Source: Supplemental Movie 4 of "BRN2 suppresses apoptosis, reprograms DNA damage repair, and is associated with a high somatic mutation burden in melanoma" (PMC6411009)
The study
The authors study BRN2 (POU3F2), a POU-domain transcription factor expressed in melanoma, and ask whether it has a role in the response to DNA damage. They damage DNA in a stripe across the nucleus of living cells with a 750 nm multiphoton laser (laser microirradiation) and film fluorescently tagged proteins.

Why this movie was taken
It tests a BRN2 point mutant, N406A, designed to disrupt DNA binding; a companion movie shows wild-type BRN2. The cells are human U-2 OS osteosarcoma cells, which do not express BRN2 of their own, transiently transfected with mCherry-BRN2 N406A. Two panels show the same field: right, red, mCherry-BRN2 N406A; left, blue, most likely the DNA dye Hoechst 33342 (not stated for this movie). Confocal images every 10 s; the printed clock runs from -00:30 to 07:00 min, with irradiation at about 0. The stripe position is not marked in the first and last frames. No scale bar is visible there.

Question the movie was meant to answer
Does the distribution of the tagged mutant protein in the nucleus change after laser microirradiation, and if so, where and when?

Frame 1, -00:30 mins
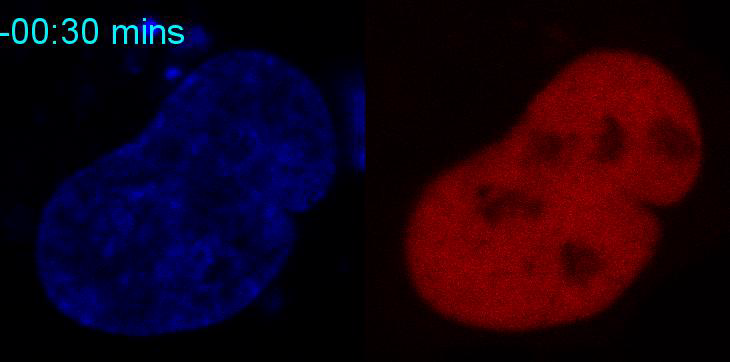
BRN2 is a POU-domain transcription factor that grips DNA through two linked modules, the POU-specific domain and the homeodomain; the N406A substitution is designed to break that grip. U-2 OS cells make no BRN2 of their own, so the tagged mutant cannot lean on native partner copies, though transient expression may exceed normal levels. When a laser stripe damages DNA, cells in other studies gather PARP1 within seconds [PMC12913851], and poly(ADP-ribose) chains, loosened chromatin and repair factors such as Ku follow over seconds to minutes. The experiment asks whether the mutant moves toward or away from that damage, and so whether any response needs normal DNA binding.

Thirty seconds before irradiation, this interphase nucleus is undisturbed. mCherry-BRN2 N406A is almost wholly nuclear, so the mutation has spared nuclear import and retention. It fills the nucleoplasm nearly evenly, through both lobes of the deeply notched nucleus, and is depleted from several irregular compartments, most likely nucleoli. The probable Hoechst signal shows finely mottled chromatin, and the mutant's faint unevenness runs against it, slightly lower where the dye is brighter. A mobile protein partly kept out of dense chromatin would look like this, but the pattern does not prove lost binding. No stripe of enrichment or depletion exists yet; this even distribution is the baseline.

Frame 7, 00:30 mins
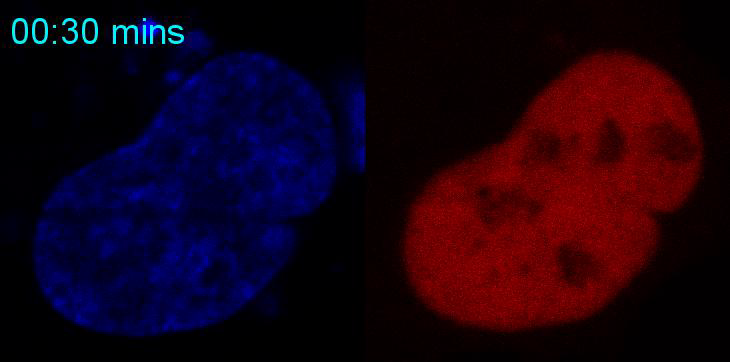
The laser has now left its track in the chromatin: a thin, straight band of weakened DNA-dye signal crosses the larger lobe, clips the lower edge of the patchy probable nucleolus and reaches the notch. It is absent at 00:00 and present at 00:10, with the dye down by about a quarter, so irradiation fell between those frames. Two-photon bleaching of Hoechst would explain the dimming, and local chromatin loosening, which PARP1 drives in other cells [PMC12913851], may add to it. The dye loss marks where the light was absorbed but does not itself measure DNA breaks.

mCherry-BRN2 N406A responds weakly along the same line. Its gain is too faint to see in a single frame, but compared with the nucleoplasm on either side the stripe gains about 3 to 4% by 00:10 and 5 to 6% by 00:30, well above the variation elsewhere in the nucleus. The lower half of the patchy nucleolus, where the track crosses it, also becomes less empty of mutant, while its upper half does not change. Local loosening could let more of a mobile protein in, or the mutant may keep some affinity for the damaged site. Photoconverted Hoechst can also mimic recruitment, with signal reaching the red range [PMC6392149], so the gain is not yet proof of binding.

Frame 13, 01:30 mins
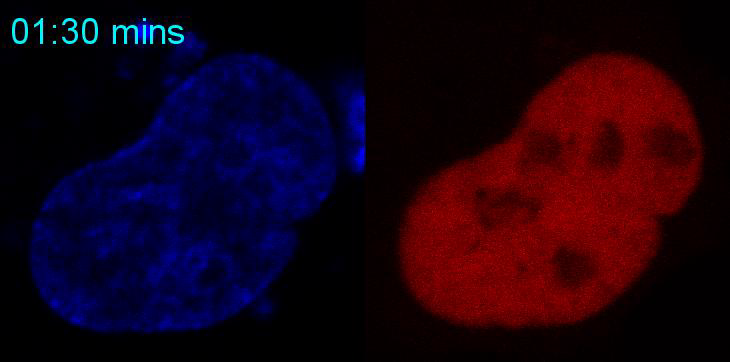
MCherry-BRN2 N406A has built up to a weak plateau along the damaged line. The stripe's excess over the neighbouring nucleoplasm reaches about 7% by a minute and then holds to a minute and a half, so it doubles from its first appearance and levels off. That rise over tens of seconds fits protein moving in better than a dye photoproduct, which should be made during the laser pulse itself, though a mixture is possible. Most of the mutant still fills the nucleoplasm and stays out of the probable nucleoli, so strong recruitment has not occurred; an excess of mobile mutant could hide part of a bound fraction.

The dye track persists. It is hard to pick out against the chromatin mottling, but its signal is still about 25% below the chromatin beside it, close to its value at 00:30. Little unbleached Hoechst has therefore returned, as expected if bleached dye stays on the DNA or the chromatin there stays loosened. The notch where the track ends is also slightly shallower than before irradiation, from gentle nuclear deformation or focal drift.

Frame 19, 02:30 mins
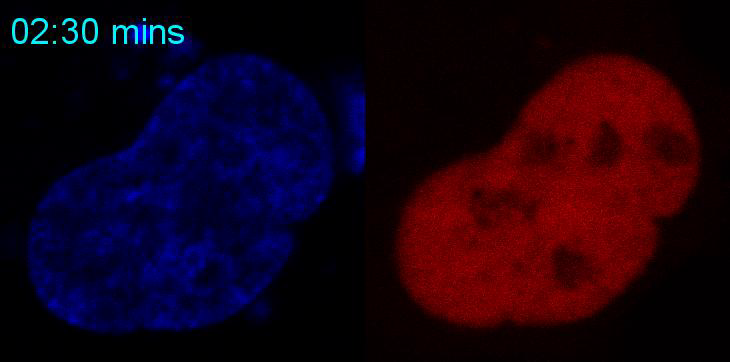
MCherry-BRN2 N406A keeps its weak excess along the damaged line: through two and a half minutes the stripe stays about 7% above the nucleoplasm beside it, neither growing nor leaving. A steady plateau this long means the mutant is not making the brief visit seen for many fast PARP-dependent factors in other cells; either the altered chromatin admits more of it or a small fraction keeps exchanging there. The rest of the pool still fills both lobes. The main probable nucleoli keep excluding it, except where the track crosses the lower edge of the patchy one, which stays partly filled. Small dim spots elsewhere in the nucleoplasm do not line up with the track.

The DNA-dye track is still present at about a quarter below its surroundings, although the chromatin mottling hides it by eye, so bleached dye has not been replaced. The waist opposite the notch deepens slightly, probably through gentle nuclear deformation or focal drift, with no evidence linking it to damage.

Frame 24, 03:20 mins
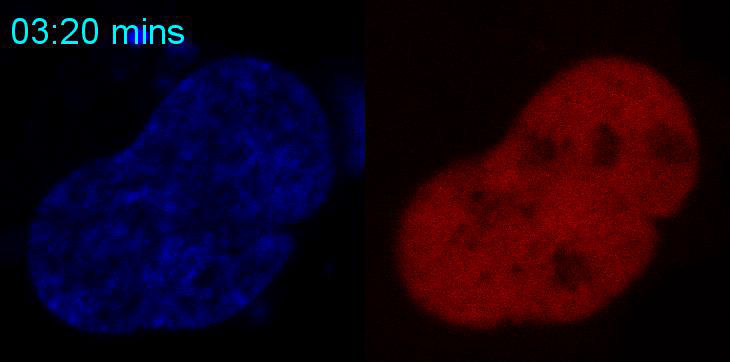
MCherry-BRN2 N406A still holds its faint stripe: at three minutes twenty seconds the damaged line remains about 6 to 7% above the nucleoplasm beside it, while the bulk of the mutant stays spread through both lobes. In other cells many PARP1-dependent factors have peaked, and some have begun to leave, by this stage, so the mutant's unbroken plateau does not follow that course. It would fit a lasting local change in chromatin that admits more mobile protein, or weak residual binding.

The patchy probable nucleolus near the waist loses contrast. Its lower part lost contrast first, as the damage appeared along the track, but from about three minutes the upper part, away from the track, fades too. At the same time the mutant's signal falls by nearly 10% across the nucleus and both the mutant and dye margins soften, so this newer change is probably focal drift. The compact nucleolus deeper in the same lobe keeps excluding the mutant.

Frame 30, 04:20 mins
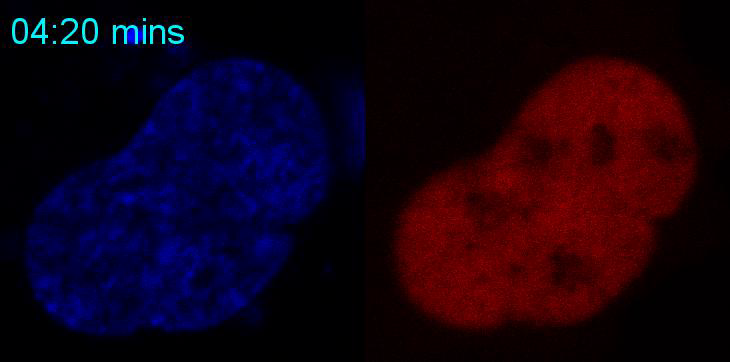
MCherry-BRN2 N406A keeps its weak stripe along the damaged line, still about 7% above the neighbouring nucleoplasm at four minutes twenty seconds. The response has not grown for more than three minutes, so no slow second wave, of the kind 53BP1 can make in other cells, has joined it. Most of the mutant remains mobile-looking and evenly spread through both lobes.

The patchy probable nucleolus near the waist now looks like a more continuous patch, but it excludes the mutant no better than a minute ago, so this is a change in outline rather than a recovery. Slow focal drift or slight nucleolar movement fits. The other probable nucleoli keep excluding the mutant, so its partition between nucleoplasm and nucleolus looks stable. The nuclear signal continues to fall slowly as the margins soften, again fitting drift. A small indentation in the far edge of the larger lobe becomes slightly clearer, probably gentle nuclear deformation or drift, and nothing ties it to the damage.

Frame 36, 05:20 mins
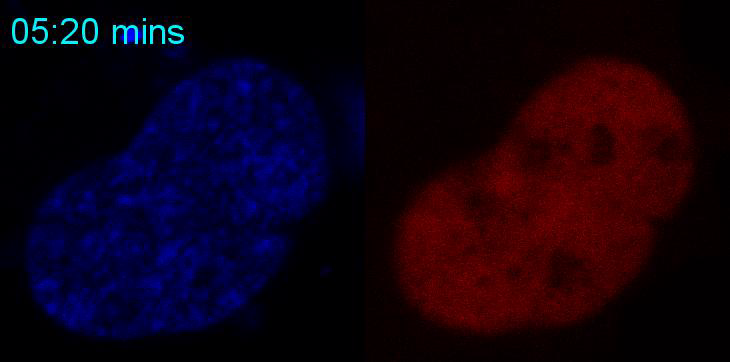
MCherry-BRN2 N406A retains its faint stripe at five minutes twenty seconds, about 7 to 8% above the neighbouring nucleoplasm, even though its signal across the nucleus is now a third below the start. The excess scales with the falling signal, so it belongs to the same mutant pool seen in this section rather than to a separate fixed glow. A brighter, diffuse patch beside the waist is a different feature: it is compact rather than stripe-shaped, lies off the track, and has grown gradually relative to the nucleus since about three minutes. It more likely reflects local nuclear thickness or nucleoplasm between neighbouring nucleoli than recruitment.

The nucleus-wide fall has no matching rise in the cytoplasm, so nuclear export is unlikely. Focal drift probably contributes, with some mCherry bleaching: the nuclear edge softens, the chromatin texture changes, and the small indentation in the larger lobe disappears by about five minutes. The patchy nucleolus near the waist loses definition, while the compact one still excludes the mutant, which fits drift better than nucleolar disassembly.

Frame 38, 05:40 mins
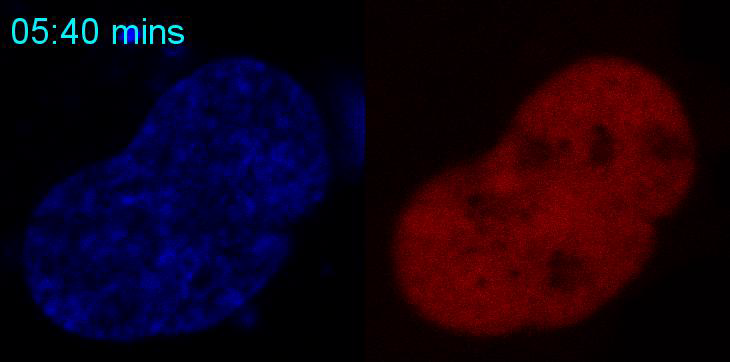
MCherry-BRN2 N406A still carries its faint stripe along the damaged line, about 9% above the neighbouring nucleoplasm. What changes is its signal across the whole nucleus, which falls to its lowest at 5:30 and then rises by about 30% within ten seconds in both lobes. New protein could not do this, because mCherry takes many minutes to mature, and the cytoplasm is too dim to have supplied a sudden wave of import. The chromatin texture shifts and the nuclear margin sharpens at the same step, so the focal plane has probably moved to a fuller section of the nucleus. Bleached mCherry would not recover this way, so much of the earlier dimming was drift. The stripe keeps its relative strength across the step, so focus alone does not create it.

The compact nucleoli and the remaining patchy one still exclude the mutant, so none had dissolved. The brighter patch beside the waist peaks briefly at 5:30, then stands out less; it stays compact, with nothing linking it to damage.

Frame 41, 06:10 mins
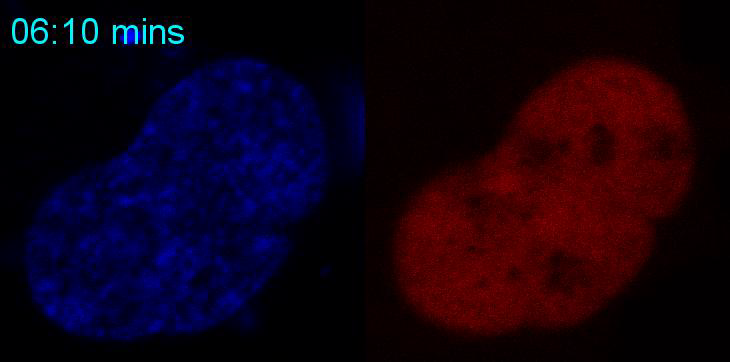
MCherry-BRN2 N406A keeps its faint stripe along the damaged line at six minutes ten seconds, about 9 to 10% above the neighbouring nucleoplasm, while the bulk fills both lobes. The slight increase over its early plateau is too small to call late recruitment, because drift has made the signal elsewhere in the nucleus more uneven as well. The compact patch beside the waist stands out again, so its fading after 5:30 was not a lasting loss. Because it returns in the same place, off the track and without lengthening into a stripe, it probably reflects local nuclear architecture, such as nucleoplasm between nucleoli, rather than damage-driven recruitment.

The mutant's nuclear signal declines again over these thirty seconds, with no matching cytoplasmic gain to suggest export. The chromatin texture shifts and the nuclear margin softens slightly, so renewed focal drift probably contributes, perhaps with some mCherry bleaching. The main nucleoli keep excluding the mutant, while the small dim spots vary from frame to frame and give no sign of a nucleolar stress response.

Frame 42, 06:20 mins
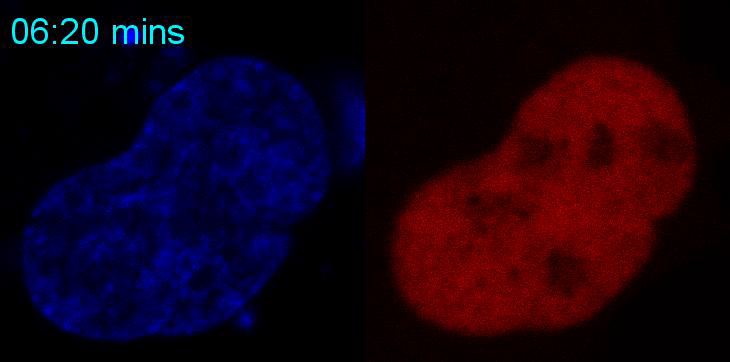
MCherry-BRN2 N406A's signal rises by about a quarter through both lobes within ten seconds, repeating the step at 5:40, while its faint stripe along the damaged line stays about 9% above the neighbouring nucleoplasm. New synthesis or import could not act this fast from so dim a cytoplasm. The chromatin pattern shifts and the nuclear margin sharpens at the same moment, so the optical section has probably returned to a better-focused plane. The signal now reaches about nine tenths of its starting level, so the decline up to 6:10 was mostly drift, with bleaching a minor part. A stripe that survives this change of plane unchanged in relative strength is unlikely to be a focus effect.

The sharper section tests the nucleolar identification unevenly. The compact compartment deep in the larger lobe, the one beside the waist and the central one in the smaller lobe contain dye-poor holes, partly rimmed by denser chromatin, as expected for nucleoli. The patchy compartment instead overlies dye-bright chromatin, so it may be only grazed by the section or be another structure. The compact bright patch beside the waist stands out less as the surrounding nucleoplasm brightens, which further weakens any case for recruitment there.

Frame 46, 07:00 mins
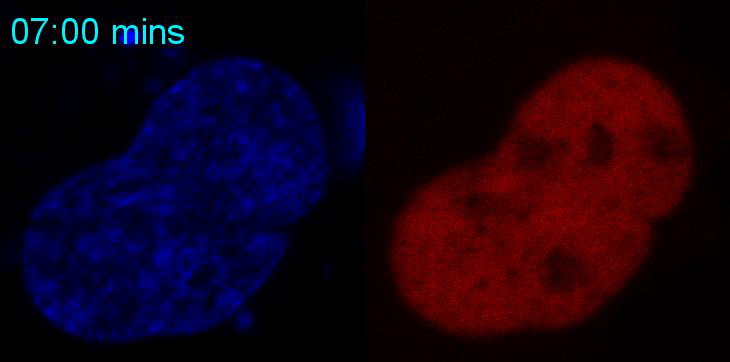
MCherry-BRN2 N406A ends the movie with a weak, lasting enrichment along the damaged line: at seven minutes the stripe is about 10% above the neighbouring nucleoplasm, and the dye beneath it is still about 30% lower. Most of the mutant fills the nucleoplasm of both lobes and stays out of the probable nucleoli, so the enrichment involves a small part of the pool and is hard to see by eye. It does not decay over the period filmed. Residual affinity for the damaged site could hold it there. So could loosened chromatin: the mutant is lower where DNA is dense throughout the nucleus, so it should rise where DNA thins. A photoconverted-dye contribution cannot be excluded without a Hoechst-stained cell lacking mCherry [PMC6392149]. No repair marker is shown, so the damage signalling itself is not measured.

By seven minutes the mutant's signal dims across the nucleus and the nuclear margin softens as the chromatin texture shifts, again fitting focal drift, perhaps with slight bleaching. The compact patch beside the waist persists near streaks of DNA-dye signal, which may mark a fold in the nuclear envelope, so local architecture remains its likeliest explanation.

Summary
BRN2 is a POU-domain transcription factor that binds DNA, and N406A is designed to disrupt that binding. Before irradiation (-00:30), the mutant fills the nucleoplasm of both lobes of one notched interphase nucleus and is depleted from probable nucleoli, so nuclear import and retention work.

By 00:10 a thin band of weakened DNA-dye signal crosses the larger lobe to the notch, marking the laser track. It reflects dye bleaching, perhaps with chromatin loosening. It becomes hard to see against the mottling, but the dye there stays about 20 to 30% low through 07:00.

The mutant gains weakly on the same line: about 3 to 4% above the neighbouring nucleoplasm at 00:10, about 7% by 01:00, then a lasting plateau that ends near 10%. The lower edge of the patchy probable nucleolus, which the track crosses, also becomes less empty of mutant. The mutant's nucleus-wide signal falls, rises within ten seconds at 05:40 and 06:20, then dims again. Chromatin texture and nuclear edges change with it, so focal drift explains this better than synthesis, import or export.

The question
Yes, but weakly: the mutant becomes slightly enriched along the laser track from 00:10, levels off by about 01:00 and stays to the end. The gain is too faint to see reliably in single frames and emerges when the stripe is compared with its flanks and with -00:30. Until 02:30 it is several times the variation elsewhere in the nucleus; later drift makes its exact size less certain. A compact brighter patch beside the waist is not part of it and varies with focus.

In the companion movie of mCherry-tagged wild type, the same measurement gives about 19%, in a stripe visible by eye. Two GFP-tagged wild-type nuclei gain roughly 40 to 70%, and two nuclei given a PARP inhibitor only about 3 to 8% or nothing clear. One mutant nucleus therefore suggests that N406A reduces the response without clearly abolishing it, but differences between cells, expression and laser dose are not controlled. Loosened chromatin, residual binding and photoconverted Hoechst [PMC6392149] could each supply the small remainder. No repair marker confirms active damage signalling in this cell.

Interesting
1. The mutant stays out of the probable nucleoli except where the laser crosses one. Because N406A should weaken DNA binding, this exclusion may not need it; nucleolar crowding or composition could suffice, and the laser may disturb it locally. I am confident of the exclusion, less so of the cause, and the patchy compartment overlies bright DNA dye. Co-imaging fibrillarin or nucleophosmin, with mCherry alone and wild-type BRN2 as controls, would test it.

2. The mutant is slightly lower where DNA is dense, whereas the wild type in its companion movie is higher there. This fits weaker chromatin binding, and would let the mutant rise wherever damage thins the DNA. Confidence is moderate, with one nucleus of each. FRAP or single-molecule tracking at matched, low expression would measure binding; mCherry alone would show how much a non-binding protein gains in the stripe.

3. The weak stripe grows over tens of seconds, as protein movement would, but a dye photoproduct could be mixed in. Confidence is moderate. Hoechst-stained cells without mCherry would measure the photoproduct, and PARP inhibition of mutant cells would show whether the remaining gain needs poly(ADP-ribose).

